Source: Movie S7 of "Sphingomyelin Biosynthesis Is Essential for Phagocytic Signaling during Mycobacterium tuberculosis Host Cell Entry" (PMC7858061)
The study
The authors block sphingolipid production in phagocytic cells, genetically or with drugs, and test how this bears on uptake of mycobacteria and of zymosan A beads, yeast-derived particles that mimic a pathogen.

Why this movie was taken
It is part of the tests of phosphoinositide signalling during phagocytosis. Mouse RAW264.7 macrophages were transfected with PH(AKT)-GFP (green), a biosensor that binds the lipid PI(3,4,5)P3, so local green enrichment at the membrane reports that lipid. Zymosan beads are red. Two panels, by their labels: left, wild type (WT); right, Sptlc2, a knockout lacking a subunit of serine palmitoyltransferase, the first enzyme of sphingolipid synthesis. The caption mentions only the knockout cell, but both are shown. Live confocal imaging, one frame every 15 s, printed clock 0 to 600 s. Scale bar 5 µm.

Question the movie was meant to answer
Does the PI(3,4,5)P3 reporter change in level or distribution where beads touch the cell, when and where, what becomes of the beads, and do the two genotypes differ or not?

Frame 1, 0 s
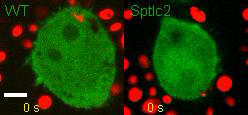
Macrophages recognise zymosan through receptors for its yeast-wall sugars, Dectin-1 chief among them. Signalling from engaged receptors normally recruits class I PI3-kinase, which converts PI(4,5)P2 in the inner leaflet to PI(3,4,5)P3. That lipid helps a cup complete its closure, above all around large particles (PMC4634337); it usually disappears soon after the phagosome seals. PH(AKT)-GFP is soluble until it binds PI(3,4,5)P3, or the breakdown product PI(3,4)P2 (PMC12444860), so a cup making the lipid should appear as a bright rim against the cytosolic pool. The experiment asks whether blocking sphingolipid synthesis, which could alter receptor engagement or membrane organisation, changes that step.

At 0 s both cells look close to rest: PH(AKT)-GFP fills each cell body, and no bead is outlined by a reporter-rich cup. The WT cell has small ruffles or spikes on one flank, slightly reporter-rich, which could mean modest basal PI(3,4,5)P3 or simply folded membrane. Its round reporter-poor areas may be vacuoles or nucleoli. One zymosan particle overlaps its upper margin, but a single optical plane cannot say whether it is inside. The Sptlc2 cell is smoother, with beads close to its lower edge and a small fragment at its margin. Its bead contacts show no clear enrichment yet.

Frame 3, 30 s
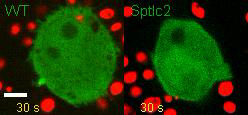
The Sptlc2-knockout macrophage has begun to reach for a particle: within 15 s its flank pushes out a broad protrusion to the top of a large zymosan bead, and at 30 s it still holds that position, the cell edge curving inward beside the bead. Extension this fast probably reflects actin polymerisation, so the knockout can still remodel its edge near a target, whether through receptor engagement or by chance ruffling. PH(AKT)-GFP fills the protrusion no more brightly than the cell body and forms no rim at the bead, so PI(3,4,5)P3 is not detectably concentrated there yet. This may be an early cup or only a touch.

In the WT cell, the reporter brightens by 15 s into a compact spot on the ruffled flank and stays there. No bead touches it in this plane, so it probably marks PI(3,4,5)P3 in a ruffle, or folded membrane. A bead now in focus beside the opposite flank draws no enrichment.

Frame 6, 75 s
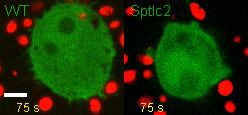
The Sptlc2-knockout macrophage is probing for particles in several places but has not closed a cup. On the flank opposite the large bead, it pushes out a blunt protrusion by 60 s. A dim, out-of-focus particle beneath it is sharper at 75 s, perhaps drawn in, perhaps just shifting through the focal plane. Another small projection rises toward the upper bead pair. PH(AKT)-GFP shows no clear rim at these contacts, and the protrusion at the large bead narrows without wrapping it. Actin-driven extension therefore seems intact here, with no detectable PI(3,4,5)P3 build-up yet.

In the WT cell, the bright flank spot fades at 45 s and is gone by 60 s, which fits a transient ruffle. On the opposite flank a small reporter-edged loop with a dark, bead-free centre forms at 45 to 60 s and has flattened into the margin by 75 s, probably a ruffle curling over and falling back. Dark, vesicle-like spots lie just inside the margin there, but they were present beside the loop before it vanished, so nothing shows that it closed into a macropinosome. Nearby WT beads remain unwrapped.

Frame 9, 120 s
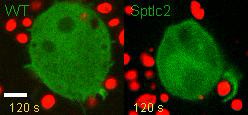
The Sptlc2-knockout macrophage is now building a phagocytic cup, so the earlier contact with the large bead was more than a passing touch. By 90 s the protrusion sends a thin extension past the top of the bead. By 105 s a PH(AKT)-GFP-rich arc curves around the bead's far side, and by 120 s it is longer, reaches below, and shines about 1.4 to 1.6 times as brightly as the cytosol. So thin a sheet outshining the cell body suggests local PI(3,4,5)P3, although folded membrane could add signal. PI3-kinase activity therefore probably persists without Sptlc2. A dark gap separates arc from bead and the lower side looks open, so this is a loose, unsealed cup. The cell's apex also points toward the upper bead pair, with a brief bright point at 105 s that touches no bead, while the opposite protrusion has withdrawn.

The WT cell raises a spiky ruffle on one flank and, by 120 s, a small reporter-rich tuft beside a lower bead. It wraps nothing, so this is perhaps probing.

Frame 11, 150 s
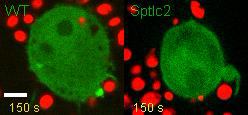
The WT macrophage is now probably starting a cup of its own. The tuft beside the lower bead, which I had called perhaps just probing, condenses by 135 s into a compact PH(AKT)-GFP spot more than twice as bright as the cytosol and stays bright at 150 s. It sits where the cell meets that bead, but also faces a second, out-of-focus bead beneath the cell, so either contact could be the trigger. A thin projection arches over the first bead's other side. This fits local PI3-kinase activity producing PI(3,4,5)P3 at a particle contact, although the spot is a point rather than a continuous rim and folded membrane may add to it. A fainter spot appears on the opposite flank with no bead touching it.

The Sptlc2-knockout cup does not close. By 135 s its protrusion swells into a rounded lobe above the bead, and by 150 s the far arm is thinner and shorter and no longer reaches beneath. The reporter in the lobe roughly matches the cell body, so the earlier enrichment is weakening or has moved out of plane. The bead sits slightly lower, still outside; the cup may be stalling or reshaping.

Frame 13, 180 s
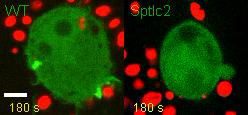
The two macrophages now diverge. The Sptlc2-knockout cell abandons its cup: the far arm shortens to a hook by 165 s and is gone by 180 s, leaving a blunt lobe above a bead that is still outside. PH(AKT)-GFP in the lobe is no brighter than in the cell body, so no local PI(3,4,5)P3 is detectable. The cup probably failed to hold enough receptor contact or actin support, though the arm could have left the focal plane. The apex pointing at the upper bead pair also rounds off.

The WT cell strengthens its contact. The reporter spot lengthens along the cell-facing side of the lower bead, and the projection arches over it by 165 s, then becomes ruffled by 180 s with extra reporter near the bead. This supports PI(3,4,5)P3 production in an open, patchy cup. The opposite flank's faint spot becomes intense too; a dim red speck lies nearby, so particle contact is possible but a ruffle remains likely. One cell per genotype cannot establish a difference.

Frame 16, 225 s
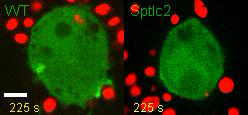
The Sptlc2-knockout macrophage completes its withdrawal from the large bead. Its lobe collapses to a small point by 195 s and is gone by 210 s, leaving a smooth margin and an unengulfed bead alongside. No PH(AKT)-GFP rim remains, so this attempt ends without detectable PI(3,4,5)P3 at the contact. The cell can still remodel its edge: its apex sharpens toward the upper bead pair by 210 s, then broadens by 225 s, again without enrichment. A small red fragment at the lower margin overlaps the cell edge, but one plane cannot show whether it was taken in.

The WT cell keeps reporter at its lower bead. The arching projection reaches partly down the bead's far side at 195 s, then shortens, leaving a thin reporter-rich line along the cell-facing side and top. PI(3,4,5)P3 production probably continues there, but the cup remains open and is not advancing. The opposite flank's patch persists but dims by 225 s, with no full-sized bead in it, longer-lived than the first ruffle spot.

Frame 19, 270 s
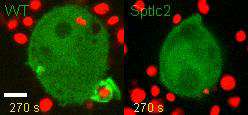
The WT macrophage now commits to the lower bead, so the open cup I described as not advancing had only paused. At 240 s a thin PH(AKT)-GFP arc curls over the bead, by 255 s it thickens and runs down the far side, and by 270 s reporter surrounds the bead in this plane, with an outer sheet flaring beyond it. The ring follows the bead closely and far outshines the cytosol, strong support for PI(3,4,5)P3 in the cup membrane, although stacked folds may add signal. The abrupt spread probably reflects PI3-kinase and actin reinforcing each other as more receptors engage. One plane cannot show whether the cup has sealed. The opposite flank's patch shrinks and dims, briefly loop-like at 240 s.

The Sptlc2-knockout cell pushes its apex into a small projection near the upper bead pair. At 255 s its tip lights to nearly twice the cytosolic level, and by 270 s this is gone, perhaps brief PI(3,4,5)P3 or folding. The tip stops almost 2 µm short of the nearest bead, so this bright point is no cup. Nothing is wrapped, and the large bead stays outside, without a rim.

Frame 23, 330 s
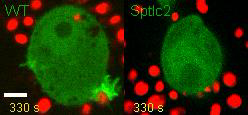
The WT macrophage shifts PI(3,4,5)P3 signalling from a bead-hugging ring to the ruffles beside it. PH(AKT)-GFP thickens into a bright mass on the bead's outer and upper sides at 285 to 300 s, then breaks into spikes by 315 s. By 330 s the bead is dimmer, overlaps the cell margin and has no continuous rim. The cup may have sealed and its membrane begun losing PI(3,4,5)P3, or it may have slipped open or left this plane; uptake is not established. The persistent spikes probably reflect continuing PI3-kinase and actin activity in the surrounding membrane. The opposite patch fades by 315 s, and a thin, modestly reporter-rich projection follows there.

The Sptlc2-knockout macrophage rounds off its apex by 330 s without capturing the upper beads, while a neighbouring cell's process enters above. More small particles gather at its lower margin from 300 s, yet none draws a clear reporter rim, so contact alone does not detectably raise PI(3,4,5)P3 here.

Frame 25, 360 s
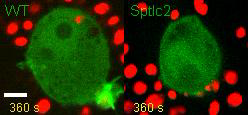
The WT macrophage renews PI(3,4,5)P3 signalling directly over the lower bead, which weakens my earlier suggestion that the cup had sealed and was losing the lipid. PH(AKT)-GFP spreads from the spikes into a thick band across the bead's top at 345 s. By 360 s it forms a compact mass, the brightest signal in the cell, with the bead showing only as a faint patch inside. The bead is probably slipping out of focus while the cup's reporter-rich membrane folds over it and is caught face-on. Stacked folds add brightness, and sealing remains unproven. Thin projections still reach outward, so actin remodelling continues. On the opposite flank, the thin projection curls and by 360 s makes a small bead-free loop, probably a ruffle folding back.

The Sptlc2-knockout macrophage only repoints its apex slightly. Small particles stay at its lower margin, overlapping the edge, without a clear reporter rim, so they still draw no detectable PI(3,4,5)P3 response.

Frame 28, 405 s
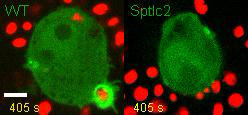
The WT macrophage now encloses the lower bead in a PI(3,4,5)P3-rich cup. The bead is nearly hidden under the reporter mass at 375 s, then reappears at 390 s inside a thick PH(AKT)-GFP ring that is sharp and complete in this plane by 405 s. This supports the idea that the mass was cup membrane seen face-on, with bead or cup then shifting in depth. At 375 to 390 s the cytosol is 10 to 18 per cent dimmer than at 240 s, most strongly near the cup, while the cell's total signal is no lower. That fits sensor leaving the cytosol for the cup. A ring this bright, more than two minutes after the first, suggests sustained PI3-kinase activity, probably in a cup still open above or below, or only just sealed. On the opposite flank, the bead-free loop folds into a compact bright patch, and a second small spot lights just inside the margin at 390 s, fading by 405 s.

The Sptlc2-knockout macrophage broadens its apex. One shoulder brightens slightly at 390 s, and at 405 s a small reporter spot lights its other upper flank, about 1.6 times the cytosol. Neither touches a bead in this plane, so they may be PI(3,4,5)P3 in ruffles or folded membrane. The small particles at its lower margin still lack rims.

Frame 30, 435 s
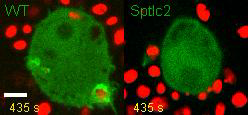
The WT macrophage's PI(3,4,5)P3 signal at the lower bead now begins to decline. The PH(AKT)-GFP ring thins by 420 s and by 435 s is dimmer and uneven, with the bead still inside it and fewer outer spikes. The cytosolic pool brightens again as the ring fades, as expected if sensor is released, so loss of focus alone is unlikely to explain the drop. This fits a cup at or near closure, when lipid phosphatases would normally outpace PI3-kinase, but sealing remains unproven. On the opposite flank, the compact patch opens into a dark-centred loop, and a smaller reporter-edged ring forms just inside the margin, where a spot had flared at 390 s. It holds a trace of bead-channel signal, barely above the background, so it may be a macropinosome or a vesicle carrying a zymosan fragment.

The Sptlc2-knockout macrophage stretches its bead-free spot into a pointed, reporter-edged ruffle at 420 s, then loses it by 435 s as the whole cell rounds off, so that signal was transient. A bead newly in plane beside the other flank has a dim reporter-bearing wedge, perhaps a process from this cell or a neighbour. No bead here has a clear rim.

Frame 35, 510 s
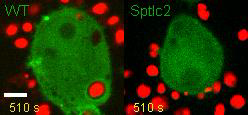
The WT macrophage has now very probably internalised the lower bead, and its phagosome is losing PI(3,4,5)P3. The bright PH(AKT)-GFP ring weakens to patches by 465 s. By 480 s the bead sits sharply in focus inside a smooth, spike-free margin, with cytosol on every side, and by 510 s only a faint rim remains. Part of the drop up to 480 s may be optical, because the bead's visible cross-section more than doubles and the plane leaves the bright, face-on cup membrane. The further fading at 495 to 510 s, at steady focus, is more secure; after closure, phosphatases probably consume the lipid while PI3-kinase input falls. The dark gap around the bead fits a loose phagosome lumen. The cell also starts new signalling: from 450 s a reporter-rich fold grows at its lower edge beside the second, dim bead and arches over it by 510 s, probably a second cup. The opposite flank's loops collapse into a smaller patch as a bead and a fragment come into plane just outside, and a bead-free spot appears near the top at 510 s.

The Sptlc2-knockout macrophage tapers its apex again but engulfs nothing. The wedge beside its flank bead vanishes by 450 s, and only a tiny, dim reporter point meets that bead at 510 s, without a rim.

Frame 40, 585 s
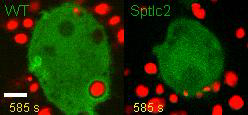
The WT macrophage relights its phagosome, so my account of a simple PI(3,4,5)P3 decline was incomplete. PH(AKT)-GFP returns as a near-continuous ring around the enclosed bead at 525 s, about 1.6 times the cytosol, stays bright through 555 s and fades by 585 s. Bead size and cytosol brightness hold steady, so this is a real second rise and probably a new pulse of PI3-kinase activity. The fold over the second bead flares in step, exceeding twice the cytosol from 525 to 555 s and dimming by 570 s, so the two neighbouring contacts may share one burst of signalling; the image edge hides the second bead's fate. In neutrophils this reporter also pulses on some phagosomes, which the authors link to transient reopening (PMC12444860), and actin flashes recur on macrophage phagosomes (PMC2920849). A sealed, reopening or never-closed cup would all fit. The opposite flank keeps a small bead-free loop, possibly a macropinosome.

The Sptlc2-knockout macrophage pushes a blunt protrusion by 540 s to where its flank bead pair had dimmed and left the plane. Whether it moved the beads is unclear. The protrusion carries no reporter enrichment, although a small bead-free point lights on the shoulder above it at 555 s. It then narrows, and nothing is visibly engulfed.

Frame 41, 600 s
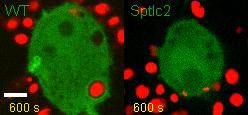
The WT macrophage ends the movie with its second PI(3,4,5)P3 pulse spent: PH(AKT)-GFP around the enclosed bead falls almost to the cytosolic level while the bead stays in focus inside the cell, so phosphatases have probably again outpaced PI3-kinase. The fold at the second bead stays dim too. On the opposite flank, the loop keeps a slightly darker centre and gains a bright tail running to the margin, with no full-sized bead inside it, probably ruffle or macropinosome membrane still folding.

The Sptlc2-knockout macrophage withdraws its flank protrusion, and a dim bead reappears just where the tip had been. That bead was therefore probably shifting in depth rather than being engulfed. Particles at the lower margin still draw no rim.

Over 600 s, the WT cell very probably took in one bead with strong, repeated PI(3,4,5)P3 signalling and signalled strongly at a second. The knockout made one weak, brief arc, abandoned it and visibly engulfed nothing; its other brief bright points touched no bead. This suggests poorly sustained signalling at contacts without Sptlc2, but one cell per genotype in one plane cannot establish it.

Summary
Macrophages swallow zymosan by coupling receptor engagement to PI3-kinase. The PI(3,4,5)P3 it makes helps the actin-driven cup close and normally falls after closure. The WT cell followed this course with pauses. PH(AKT)-GFP concentrated at a bead contact by 135 to 150 s, surrounded the bead by 270 s, shifted into neighbouring folds at 285 to 330 s, and formed a complete ring again by 405 s, while the cytosolic pool dipped. The signal declined from 420 s. By 480 s the bead lay within the cell outline, very probably internalised. The reporter returned around it at 525 to 555 s and was nearly gone by 600 s. A second bead drew a reporter-rich fold from 450 s that flared at the same time; its fate is out of view. Bead-free ruffles and loops on the opposite flank also carried reporter.

The Sptlc2-knockout cell reached a large bead by 15 s and extended a modestly reporter-rich arc around it at 105 to 120 s, then withdrew by 210 s. Later protrusions captured no full-sized bead. Brief bright points at its edge (255, 405 to 420 and 555 s) touched no bead. Small fragments overlapped its lower margin without clear rims, and their uptake is unresolved.

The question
The movie answers partly. In WT, PI(3,4,5)P3 reporter clearly rises at one bead contact (150 s), encircles the bead (270, 405 and 435 s) at more than twice the cytosolic level, and falls to near that level around a probably internalised bead (600 s). A second bead's contact also exceeded twice the cytosol (525 to 555 s); most others drew little. In the knockout, only a weak, brief arc formed at a bead (105 to 120 s, about 1.4 to 1.6 times the cytosol at 120 s); by 150 s it was receding, and that bead was still outside at 600 s. The two fully visible beads were similar in size (about 3 µm), so size does not explain the contrast. These two cells therefore differ in the strength, duration and outcome of signalling. Whether the genotypes differ is not settled: there is one cell each in one plane, folded membrane can mimic enrichment, contacts were otherwise unmatched, and the knockout's cytosolic sensor was about a fifth brighter, which makes weak rims harder to see. The sensor also binds PI(3,4)P2 (PMC12444860), so its fading need not track PI(3,4,5)P3 exactly.

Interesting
1. The WT phagosome relit at 525 to 555 s, in step with the neighbouring second contact. This could be a second PI3-kinase pulse on a sealed phagosome, a burst shared with the new cup, or a cup that reopened or never closed. Pulses of this reporter on neutrophil phagosomes have been linked to reopening (PMC12444860). The relighting is clear at steady focus; its cause is uncertain. Volumetric imaging with an actin probe and an outside-only bead stain, plus acute PI3-kinase inhibition after sealing, would test this.

2. The knockout extended around its bead, then retracted. Companion movies from this study show a similar contrast: a knockout cell carrying a PI(4,5)P2 reporter held an open cup around a bead from about 330 to 510 s without taking it in, while the WT cell beside it took in several. That knockout cell already contained one particle, so uptake may not be abolished. In Sptlc2-deficient dendritic cells, zymosan uptake is blocked, surface Dectin-1 is reduced and GM1 restores phagocytic activity (PMC4592247). Loss may thus spare initial protrusion but weaken receptor engagement or sustained PI3-kinase signalling. Cells given PI3-kinase inhibitors likewise start normally but cannot finish large particles (PMC4634337). I have good confidence in the stall and low confidence in the cause. Scoring many cups for Dectin-1, actin and PI(3,4,5)P3, with and without GM1, would separate these.

3. One WT flank repeatedly made reporter-rich loops without a full-sized bead (240, 360, 435 and 600 s), perhaps a ruffling or macropinocytic hotspot. Recurrence is fairly certain; fluid uptake is not, and a trace of bead-channel signal at 435 s, barely above background, could mean a zymosan fragment. Fluorescent dextran and bead-free controls would tell.

